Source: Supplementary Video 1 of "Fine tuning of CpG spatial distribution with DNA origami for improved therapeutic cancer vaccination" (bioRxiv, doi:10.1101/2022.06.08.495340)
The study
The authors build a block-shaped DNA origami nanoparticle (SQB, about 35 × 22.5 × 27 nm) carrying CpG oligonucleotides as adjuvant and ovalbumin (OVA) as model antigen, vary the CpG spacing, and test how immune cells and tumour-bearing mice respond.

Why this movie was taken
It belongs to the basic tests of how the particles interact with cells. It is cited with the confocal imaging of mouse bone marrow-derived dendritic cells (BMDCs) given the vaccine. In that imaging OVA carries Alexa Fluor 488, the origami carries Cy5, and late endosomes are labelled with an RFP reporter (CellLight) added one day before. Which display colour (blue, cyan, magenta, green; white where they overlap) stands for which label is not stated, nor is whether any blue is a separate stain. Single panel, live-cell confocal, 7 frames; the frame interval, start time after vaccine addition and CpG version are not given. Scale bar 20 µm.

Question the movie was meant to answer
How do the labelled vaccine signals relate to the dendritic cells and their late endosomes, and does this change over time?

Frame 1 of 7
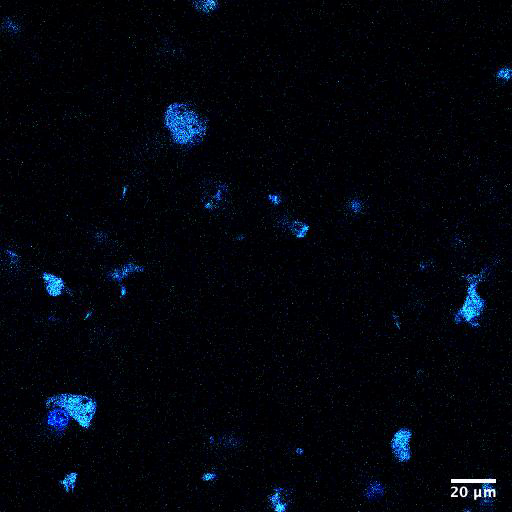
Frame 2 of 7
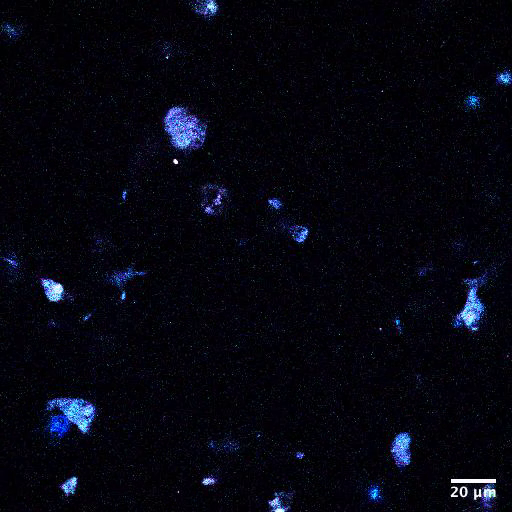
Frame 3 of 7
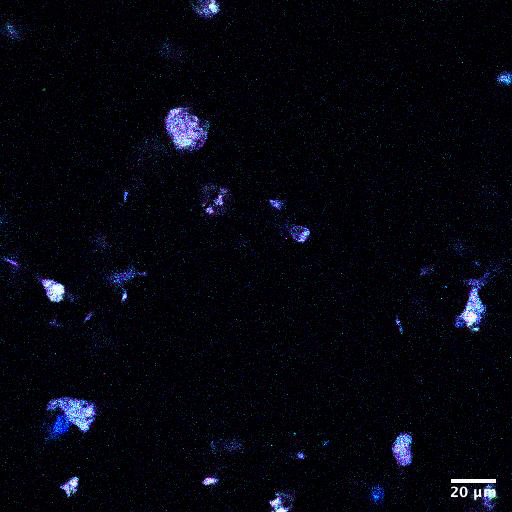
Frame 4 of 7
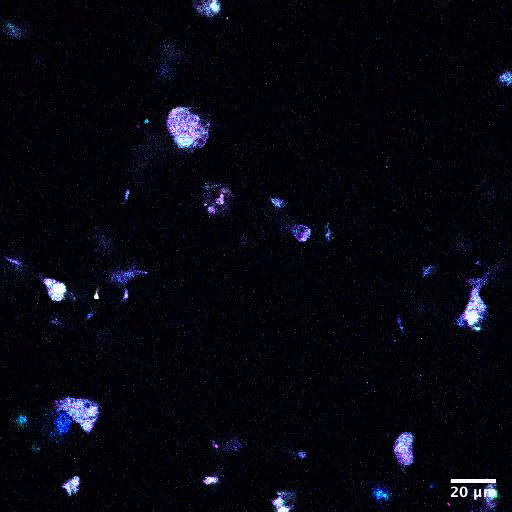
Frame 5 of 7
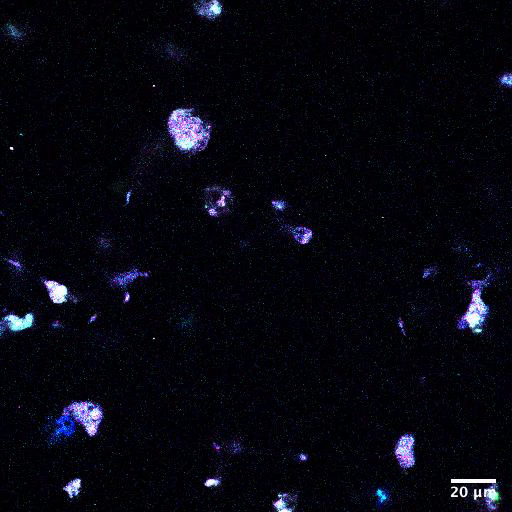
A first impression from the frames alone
The rising label builds up in resident cells, while late arrivals look richer in the labels present from the start. Seen: most cells present from frame 1 gain the rising label. Bodies that appear later are often bright, but their mix resembles the residents' early mix; the irregular body keeps that mix from frame 5 to 7. Inference: if every cell in the dish loaded from the medium at the same rate, arrivals should carry a similar share of the rising label. Either loading needs attachment or viability (drifting bodies may be dead cells or fragments), or the gain depends on time spent in the imaged field, for example light-driven permeabilisation or a rise in photoproduct or autofluorescence. The second reading would change what the movie means as an uptake record. The arrivals are few and some labels look near saturation, so the contrast is suggestive only.

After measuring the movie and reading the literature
Most late-arriving bodies have less red relative to green
Eight of ten bodies that appear after the first frame are lower than nearly all the original cells in the colour that rises during the movie, relative to green, but at least one large arrival already carries plenty of that colour, so uneven uptake is the likeliest reading and the cause remains untested.

The tests that would decide the cause cannot be run: there are no unilluminated fields, no vaccine-free illumination, no raw channels and no viability stain. What follows describes one movie.

Red rises in all 23 objects tracked from frame 1 to 7, by 1.4- to 6.3-fold, in shrinking steps. If the movie uses the palette of Fig. 1K, red is the origami's Cy5 and the curve resembles uptake nearing a plateau; neither is stated.

The first reader's contrast survives in part. Of ten arrivals I ranked, eight have a red/green ratio above no more than three of the 23 residents in the same frame; the two exceptions are small white specks. The upper-right body (frame 2) and lower-left body (frame 4) are also low in red itself. The irregular body is different. It is absent until frame 5, then shows red 72, more than 16 of 23 residents and about three times the reddest resident of frame 1. It is therefore not in the residents' early mix. Its colour is cyan chiefly because green is very high. Against my reading, among seven residents of similar blue it exceeds only three in red, two in red/blue and none in red/green. Its steady colour says little, because residents rise only 8% then. The frame-7 body is low against all six blue-matched residents, but its red ends at an unnatural straight edge, and colour blocks are visible elsewhere.

Exposure alone fits poorly. A large body never imaged before enters already red, and equally exposed residents gain very unequally: a blue round body 1.6-fold and a blurred lower-right body 1.4-fold, against a median of 3.9. These two do gain, so they do not refute exposure, and the first may include spill from its neighbour. Light reaching bodies just outside the frame or focus is also possible. I give exposure 7%.

The reader's alternative, that loading depends on attachment or viability, is compatible but untested. I favour uneven loading plus unequal green and display limits, at 60%. A background step between frames 1 and 2 is ambiguous.

The paper reports only uptake and colocalisation; Fig. S14A could not be opened. Cell-to-cell variation in particle dose is established (PMC6538724), and so is a saturating live rise (PMC3637372). What is left is a small, selected count of arrivals with low red/green, of modest interest until unexposed fields are imaged.

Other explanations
1. Imaging exposure drives the gain (permeabilisation, photoproduct, autofluorescence). For: 8 of 10 arrivals low in R/G; the irregular and lower-edge bodies are low for their brightness in R/G (0 of 7 and 0 of 6 blue-matched residents below them); all 23 residents gain, including the two low-gain bodies. Against: irregular body enters with three times the red of any frame-1 resident although never seen before; two specks are not low; gain slows; Fig. 1K free-OVA cell shows no Cy5 signal, against autofluorescence at those settings. Not excluded: exposure just outside the frame or focal plane. The direct test (unilluminated fields) cannot be run. About 7% as main cause.
2. Green-rich arrivals (more OVA or green autofluorescence) rather than red-poor. For: irregular and lower-edge bodies have ordinary absolute red and very high green. Against: upper-right and lower-left bodies have low red itself. About 15% as main cause.
3. Codec, clipping, sequential-scan motion. For: colour boxes, straight colour cut, half-resolution chroma. Against: low red persists over 145-198 pixels; irregular body's channels overlap (correlation 0.95-0.98); removing clipped pixels leaves the R/G ranks nearly unchanged. About 13% as main cause. Remaining 5%: none of these.

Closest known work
Nearest: PMC6538724 (opened), cell-to-cell differences in nanoparticle dose in one population. Same: unequal loading in one dish. Differs: quantum dots, fixed-time high-throughput imaging, A549 and other lines; nothing on drifting bodies.
PMC3637372 (opened): fluorescent particle signal rises then levels off after addition to live cells. Same: saturating rise. Differs: polystyrene, HEp-2.
PMC5634699 (opened): time-lapse, uptake differs by cell line. Differs: TiO2, no arrivals.
PMC5766568 (abstract only): light-triggered endosomal escape of fluorophore conjugates; supports only the chemical possibility of rival 1.
PMC10802255 (opened, no matching passage): later DoriVac paper.
Left as new: only the count that 8 of 10 arrivals in this movie are low in red relative to green.

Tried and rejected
My first claim that some residents never gain red: withdrawn; a tighter mask shows a 1.6-fold rise in the blue body and 1.44-fold in the lower-right body. My first claim that arrivals show no consistent bias: withdrawn; 8 of 10 are low in R/G. My first claim that the irregular body has ordinary loading: narrowed by the blue-matched test. Drift as its origin: rejected (1-2 px between frames 4 and 5; body over 30 px wide). Its constancy as evidence: no power, as residents rise 8%. Gain versus distance from centre: r = -0.04, uninformative because a raster scan lights the field evenly. Label unmixing: not attempted, palette inferred and blue clipped.

